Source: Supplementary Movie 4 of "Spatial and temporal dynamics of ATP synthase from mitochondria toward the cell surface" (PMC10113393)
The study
ATP synthase is best known from the mitochondrial inner membrane, but it has also been reported on the surface of some cancer cells. The authors use proteomics, gene expression data and imaging in cultured human lung cancer and neuroblastoma cells to study its location.

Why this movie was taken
It is one of several live confocal recordings of ATP5B, the beta subunit of ATP synthase, fused to photo-activatable GFP (green). The tag is switched on with 405 nm light, so protein already present is followed rather than newly made protein. No drug or knockdown is mentioned. Cells are probably A549, as in the matching figure; the movie's own description does not say. Red is probably CellMask, a plasma membrane dye; yellow is green-red overlap. Grey appears to be bright-field. Single merged panel, scale bar 5 µm. The methods give one image every 0.4 s for 15 min, but the file has 366 frames and no clock, so real timing is unsure.

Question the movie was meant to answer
Where is the green signal in the living cell, and does its position change over time?

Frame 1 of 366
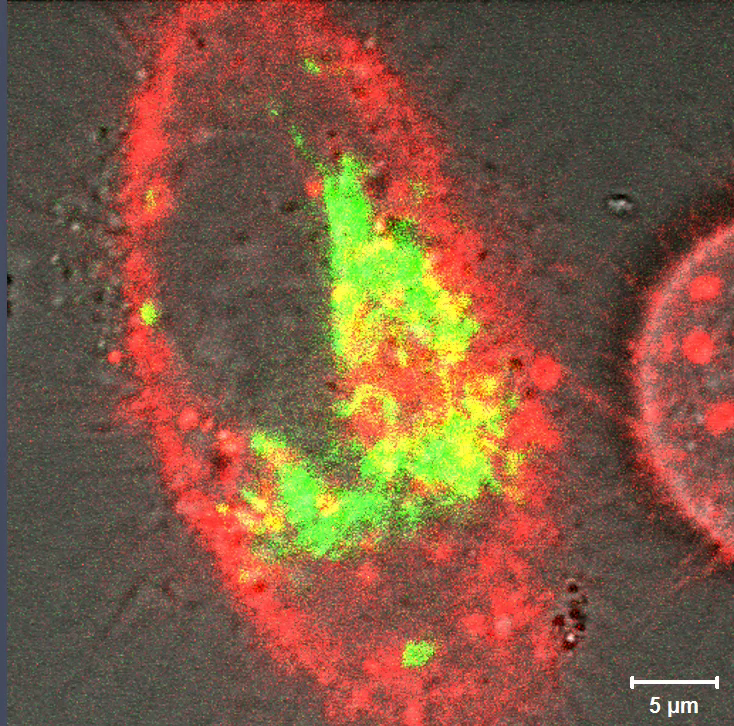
ATP5B is a catalytic subunit of ATP synthase's F1 head. It is made in the cytosol, imported into mitochondria and assembled on the inner membrane, where proton flow drives its ATP production. Mitochondria are also mobile: in other cultured cells, motors carry them along microtubules, and they fuse and divide. The experiment asks whether ATP5B already in the cell stays in this pool or also moves toward the plasma membrane, where ectopic ATP synthase has been reported.

At the start, most photo-activated ATP5B sits in a dense mass hugging one side and one end of the nucleus, the large oval that excludes both labels. This crowded perinuclear arrangement, with short, thread-like pieces at its edges, fits a clustered mitochondrial network, though no mitochondrial marker confirms it. A few isolated ATP5B bodies lie farther out, one of them in the thin cytoplasm between nucleus and cell edge; they are probably separate mitochondria or other carriers.

CellMask marks a broad rim but also internal spots and the perinuclear region, so the cell has probably internalised some dye. Overlap there therefore does not place ATP5B on the surface. The neighbouring rounded cell shows CellMask-rich bodies but no clear ATP5B, probably because it was untransfected or not activated.

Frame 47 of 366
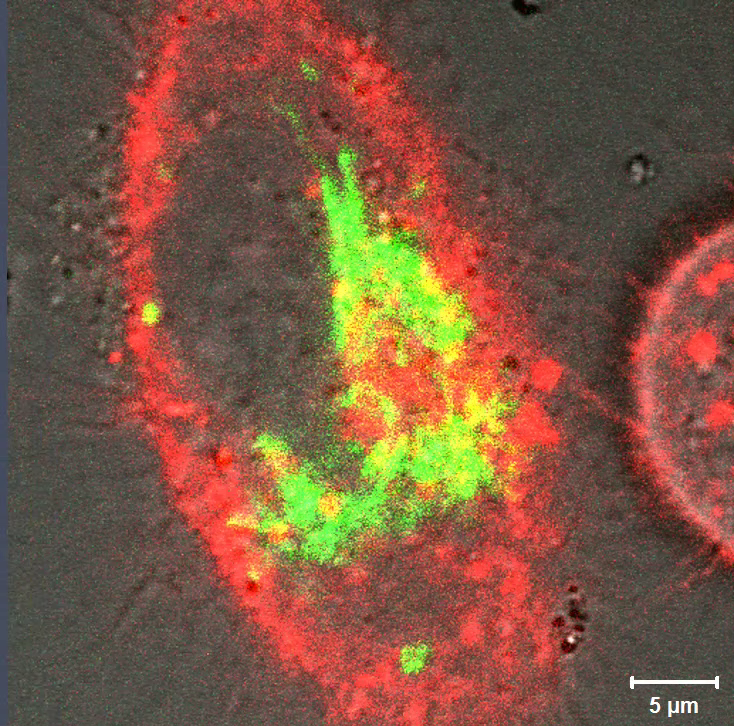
ATP5B's main pool stays beside the nucleus while its edges remodel, as expected if most of the protein is held inside crowded, tethered mitochondria. The mass keeps its outline, but its tip splits into two prongs. The thin thread beyond that tip, beside the nucleus, now looks more continuous. At the opposite end, a short process reaches toward the cell edge, pulls back and reaches out again, so it shows no net outward transport. Motor pulling and membrane bending could produce this, although small focal shifts could also join or separate thin pieces.

The isolated bodies behave differently. The bright one in the thin cytoplasm beside the nucleus barely moves, and the one in the far cytoplasm stays a compact patch about 2 µm across, wider than a single thin mitochondrion, so it may be one folded on itself. A faint spot near the rim shifts by roughly 1.5–2 µm along the edge, probably as a small mitochondrion or vesicle moving on the cytoskeleton. ATP5B does not visibly build up along the CellMask-marked rim.

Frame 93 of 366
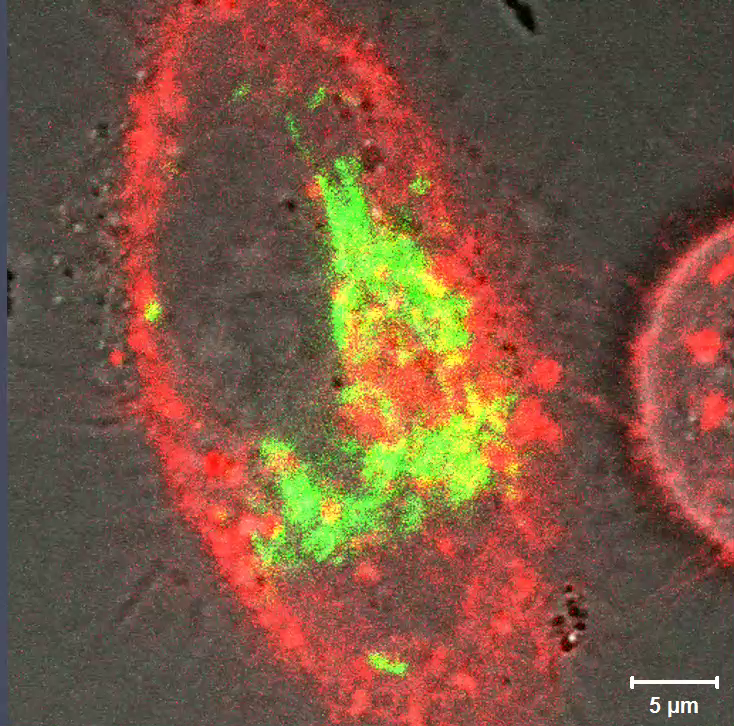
An ATP5B-bearing piece separates from the pool. At the lower end, the process reaching toward the cell edge thins over frames 58–66, its connecting thread disappears, and its tip remains as a compact spot about 2 µm inside the edge. The spot stays bright after the thread is lost, dims near frame 84 and returns weakly almost in place by frame 93. Mitochondrial fission would explain this: in other cultured cells, mitochondria extend thin tubules that then break off (PMC10998583). The thread may instead have left the focal plane. Beside it, a separate lobe of the pool becomes more prominent toward the same edge.

The isolated body in the far cytoplasm behaves like a mobile mitochondrion. It opens from a patch about 2 µm across into a rod about 2.5 µm long and less than 1 µm wide, swings its long axis around, and shifts roughly 1.5 µm. The loss of width suggests a rod that was folded or curled. Motor pulling could drive this turning.

Beyond the opposite tip, one small body shifts and another appears, probably entering focus. The body between nucleus and rim stays almost still. Most ATP5B remains perinuclear, and the CellMask-marked rim gains no continuous ATP5B signal.

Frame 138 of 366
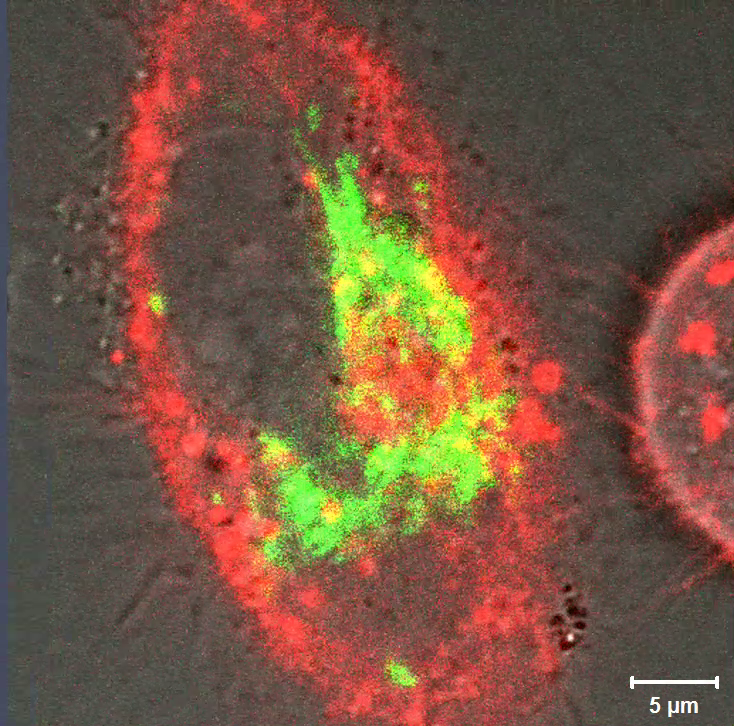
ATP5B still behaves as protein held in organelles: the perinuclear pool keeps its place while single pieces make short moves. The small spot that separated from the lower lobe becomes distinct again, then moves about 1.4 µm along the cell edge, away from the lobe, staying about 2 µm inside it. Organelle transport along a track parallel to the membrane would look like this; it is not a step toward the surface. Its continued separation from the lobe favours fission over a thread merely out of focus.

Beyond the pool's narrow tip, one small body drifts about 1 µm toward the thread that runs to the pool, while its neighbour fades, probably leaving focus. This could bring two mitochondria close enough to fuse, but no clear join is visible. The rod in the far cytoplasm keeps tilting and folds back into a shorter, wider form, so its earlier shift did not become a sustained run.

Next to the lower lobe, CellMask-rich bodies shift and expose a dark vacuole that they had covered, supporting internalised dye in probable endosomes. In the dye-rich area enclosed by the pool, a curved ATP5B strand thins but keeps its arch, probably a mitochondrion wrapped around neighbouring membranes. The rim still gains no continuous ATP5B.

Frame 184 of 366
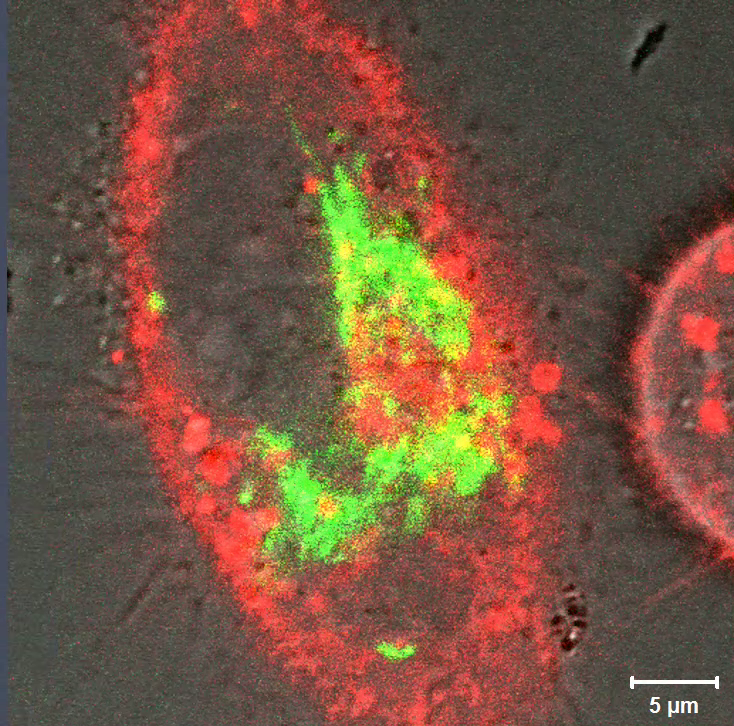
ATP5B keeps moving in discrete bodies. The isolated rod in the far cytoplasm pivots towards the nucleus-to-edge direction, swings back until it lies crosswise, then bends into a crescent, ending about 1.3 µm closer to the nucleus. This bending and reversible turning fit a flexible mitochondrion, probably pulled by motors at different points along its length.

The small body that separated from the lower lobe moves about 1.3 µm farther along the cell edge, then fades, probably leaving focus. A second ATP5B spot strengthens nearer the pool, but the two are visible together, so this is not one body moving inward. The body between nucleus and rim loses about a third of its signal and regains it almost in place, as a tethered organelle tilting through focus would.

Beyond the pool's narrow tip, the thread lengthens by roughly 1–1.5 µm, but the small body beside it drifts away from the thread and back toward the pool, making the fusion I raised earlier less likely. Beside the lower lobe, CellMask covers the dark vacuole, exposes it and covers it again. That alternation suggests dye-bearing endosomes passing over it at different depths rather than lasting fusion. The main pool holds its place, and the rim gains no continuous ATP5B.

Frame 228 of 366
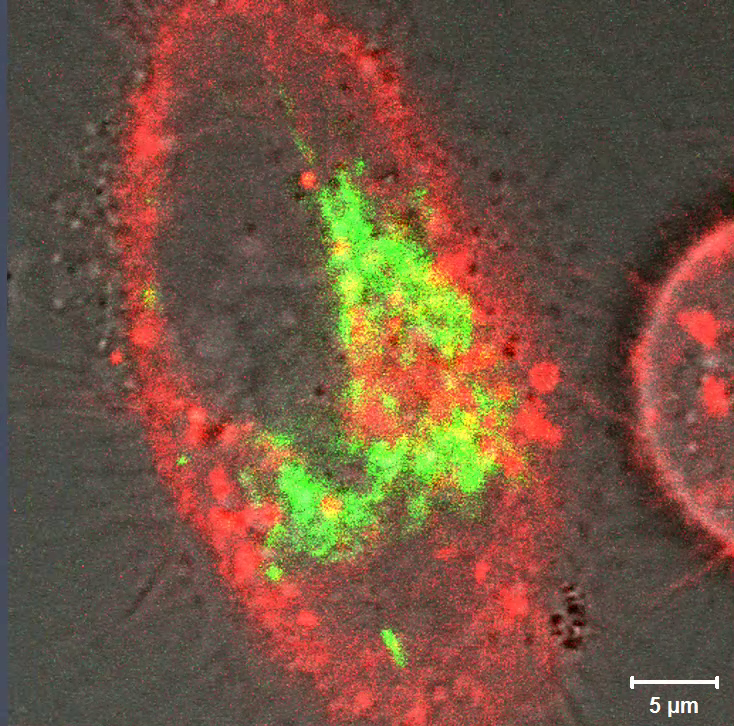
ATP5B keeps turning over in position but not moving outward in bulk. The isolated rod in the far cytoplasm straightens from its crescent and turns steadily in one direction, kinking on the way, until it lies roughly along the cell's long axis. Its centre hardly moves, so its earlier inward shift has stopped; opposing motors or a tether at one point could probably turn a flexible mitochondrion this way.

The body that separated from the lower lobe is almost invisible until about frame 212, then brightens again roughly 1.4 µm farther along the cell edge. It is probably the same body returning to focus, and it still lies about 2 µm inside the edge, so its travel remains parallel to the membrane.

At the lower lobe, diffuse ATP5B condenses into a compact spot just beyond its tip, toward the cell edge. A mitochondrion may have rounded up or pinched off, though refocusing could also do this.

The long-stable body between nucleus and rim dims to about half late in the interval, shifting only about 0.5 µm, while another small spot appears farther along the rim. They lie too far apart to link, and both changes are probably focal, so neither shows delivery to the membrane. CellMask-rich bodies beside the lower lobe rearrange again. The rim gains no continuous ATP5B.

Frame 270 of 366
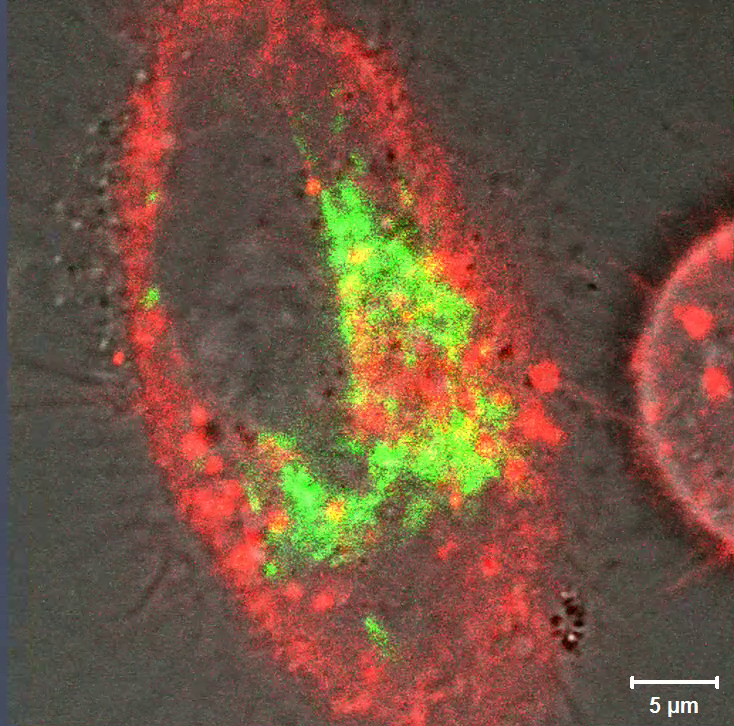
ATP5B still moves only as separate bodies, with no outward drift of the pool. The isolated rod in the far cytoplasm tilts away from the cell's long axis and shifts about 1 µm, partly toward the pool, so the stationary turning I described has become a short displacement. It then thins and dims while the main pool stays strong; tilting or drifting out of focus explains this better than general bleaching.

The body that separated from the lower lobe advances almost another 1 µm along the cell edge by about frame 240, then slides back by a similar distance. Opposing motors or a slack tether could cause this reversal, and it brings the body no closer to the membrane.

The long-stable body between nucleus and rim dims further, then brightens again at the same place. That supports a focal cause and probable tethering rather than loss of ATP5B. A second small body becomes distinct farther along this strip, with no visible path of arrival. Beyond the narrow tip, the thread shortens while small pieces appear beside it, possibly a separate mitochondrion rising into focus.

The compact spot at the lower lobe also dims and recovers almost in place. A CellMask-rich body presses closer to this lobe, and another stays embedded in it, so this overlap is internal. The rim gains no continuous ATP5B.

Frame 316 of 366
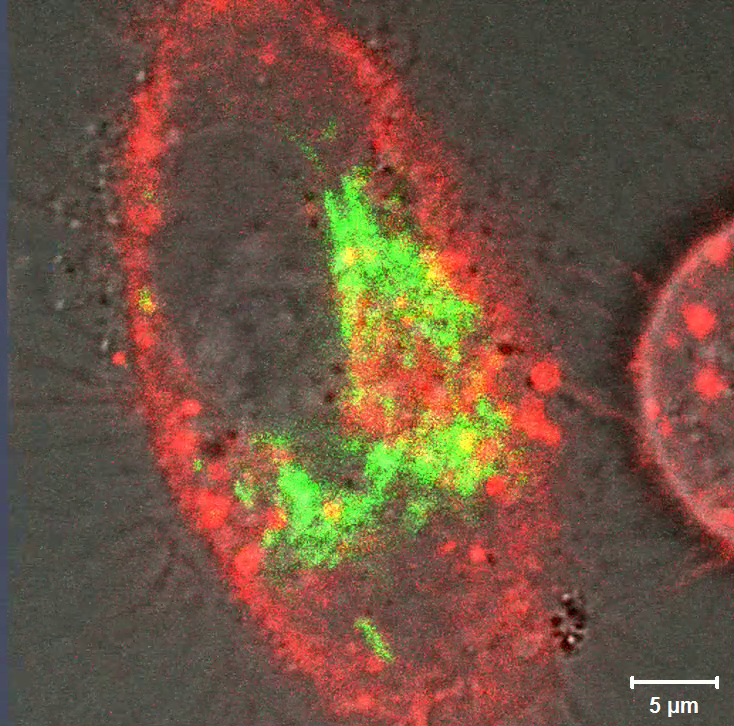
ATP5B still shows no outward transport: single organelles tilt or leave focus while the perinuclear pool stays put. The isolated rod in the far cytoplasm brightens again and reaches about 3 µm, with little change in angle. Its recovery supports my reading that it had tilted or drifted out of focus rather than lost ATP5B, and its elongated, flexible form still fits a mitochondrion.

The body that separated from the lower lobe dims and brightens but stops travelling along the edge, holding within about 0.5 µm through most of the interval, so it is probably now tethered. The compact spot at the lobe briefly overlaps CellMask, then fades almost in place, with no track to the rim. A patch beside the lobe becomes rounder and shifts only about 0.5 µm edgeward, probably a mitochondrion bending. The dark vacuole there becomes exposed again as CellMask-rich bodies shift. Several dye-rich bodies below the lobe also disappear, and overlap strengthens inside the pool's opposite lobe, consistent with moving endosomes at changing depths.

Between nucleus and rim, the long-stable body now overlaps CellMask while its neighbour nearly vanishes. In this thin strip, that overlap cannot separate plasma membrane from adjacent dye-bearing organelles. The rim gains no continuous ATP5B.

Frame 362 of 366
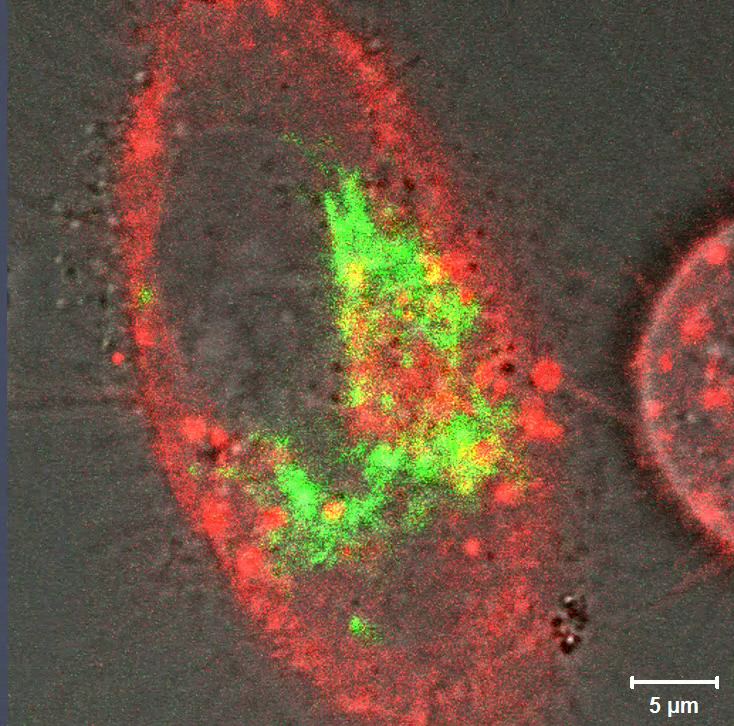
ATP5B ends the recording much as it began, in a perinuclear pool, but an edge organelle now reaches outward from it. Beside the lower lobe, the rounded patch stretches: from about frame 322 it sends out a thin ATP5B strand, partly overlapping CellMask, which extends toward the small body that separated earlier. The strand stops about 0.8 µm short and no join is visible. It is probably a mitochondrial tubule; in other cells KIF5B pulls such tubules out along microtubules, and they can then fuse (PMC7478960). The patch behind it thins and dims as the strand forms, so material may have been drawn into it.

The isolated rod in the far cytoplasm fades from its edgeward end until mostly a compact spot, about 1 µm across, remains at its nucleus-facing end. Its length fluctuates on the way and that end hardly moves, so a mitochondrion tilting or curling out of focus around a tethered end is more likely than fission or lasting shrinkage. A CellMask-rich body stays embedded in the lower lobe, probably a trapped endosome.

The body between nucleus and rim dims slightly in place, and its CellMask overlap varies and weakens at the end, so overlap here is no evidence of stable membrane insertion. The rim gains no continuous ATP5B, though a sparse or slowly delivered surface pool could go undetected here.

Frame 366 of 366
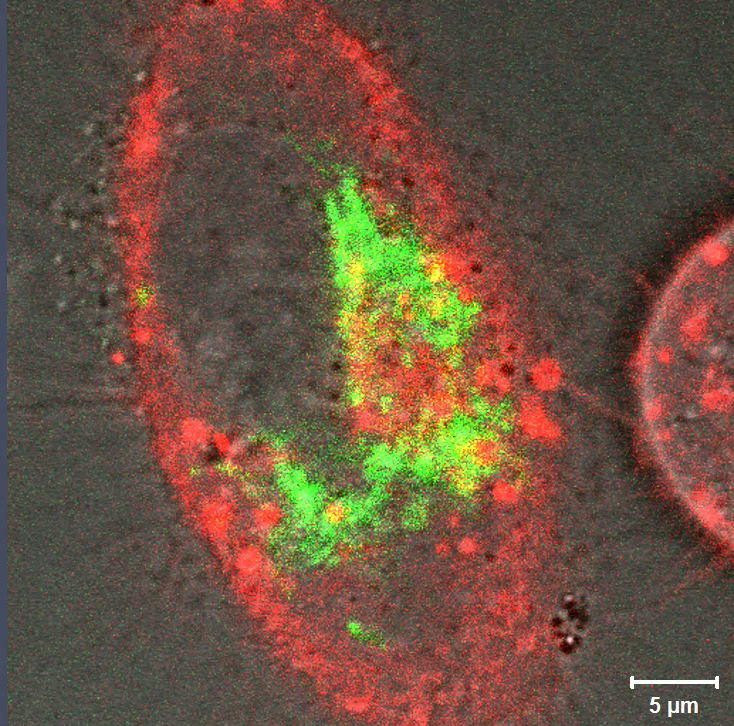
ATP5B's distribution does not visibly change over these last few frames: the perinuclear pool keeps its outline, and the CellMask-marked rim gains no continuous ATP5B. The isolated rod in the far cytoplasm shows its tail more clearly again on its edgeward side, reaching roughly 2 µm, while its nucleus-facing end stays almost in place. That quick recovery supports a flexible mitochondrion tilting through the focal plane around a tethered end, rather than fission or lasting shrinkage. The body between nucleus and rim also stays put.

The thin strand beside the lower lobe still ends just short of the separated body, so no fusion is seen. The CellMask-rich body below the pool keeps its small neighbours, and the one embedded in the lobe does not leave it, as expected of probable endosomes over so short a time.

Overall, the movie shows ATP5B mostly in a stable internal pool, probably mitochondria. Most movement at its edges is local and reversible, but one small body separates and travels a few micrometres along the cell edge without reaching it. The movie shows no delivery to the surface, but cannot exclude a sparse surface fraction.

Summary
ATP5B normally works in the F1 head of ATP synthase, which uses the inner mitochondrial membrane's proton gradient to make ATP. Here most tagged ATP5B stays in a crowded pool, probably mitochondria, curved around one side and one end of the nucleus from frame 1 to 366. If the methods' interval applies, the movie lasts about 2.4 min; if it spans 15 min, frames are about 2.5 s apart.

The pool's edges remodel. Its tip forks by frame 47. At frames 58–72 a process at the lower lobe thins and its tip separates, probably by mitochondrial fission. This small body travels nearly 5 µm along the cell edge by frame 240, fading for part of the way, then slides back and settles. From about frame 322 a patch beside the lobe sends a thin strand toward it, ending about 0.8 µm short. An isolated ATP5B patch in the far cytoplasm opens into a rod by 93, bends by 184, turns along the cell's long axis by 228, fades by 270, recovers by 316 and shortens by 362, ending about 3 µm from its start. CellMask-rich bodies, probably endosomes, rearrange around the pool. Motors and tethers probably drive these moves, but focal changes contribute. ATP5B and CellMask both fade by roughly 30%, probably bleaching.

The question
ATP5B is mainly inside the cell, beside the nucleus. Single organelles change position, but the pool shows no net outward movement and the CellMask-marked rim gains no continuous ATP5B (frames 1, 93, 228, 316 and 366). The separated body leaves the pool but stays about 2 µm inside the edge, moving parallel to it. The movie therefore answers the question partly: it shows organelle movement and no visible delivery to the surface. The small body between nucleus and rim stays within about 1 µm and overlaps CellMask only variably, so it does not demonstrate membrane insertion. In the same study's Movie 5, tagged ATP5B largely overlaps what is probably the mitochondrial marker, which supports reading the pool here as mitochondria. Related work on cancer cells reports that Drp1 and KIF5B bring ATP synthase from mitochondria to the surface along microtubules (PMC10272197); separation followed by travel fits the early steps of that route, but neither protein is tested here. Internalised dye, a single focal plane, uncertain timing and the lack of a mitochondrial marker in this recording prevent a firmer answer. A sparse or slowly delivered surface pool remains possible.

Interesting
First, one CellMask-overlapping body stays embedded in the lower lobe throughout. It could be an endosome or lysosome held at mitochondrial contacts, or merely trapped by crowding. Persistence is clear; contact is uncertain. Rab7 or LAMP1 and mitochondrial markers, with super-resolution imaging and Rab7 perturbation, could test this.

Second, one body separates from the pool, and a strand later reaches toward it. Separation and travel are fairly clear, although the body nearly vanishes around frames 172–212; fission, and any later fusion, are guesses. Fast volumetric imaging with a matrix marker and labelled microtubules, then Drp1 or KIF5B knockdown, would test whether it divided off and what moved it.

Third, a thin CellMask-positive process points toward the neighbouring cell, near dye-rich bodies that hardly move at the cell edge. It could be a retraction fibre, filopodium or tunnelling nanotube. Its persistence is fairly clear, but a connection is not shown. Actin labelling, z-stacks and dye transfer between differently labelled cells could distinguish these.

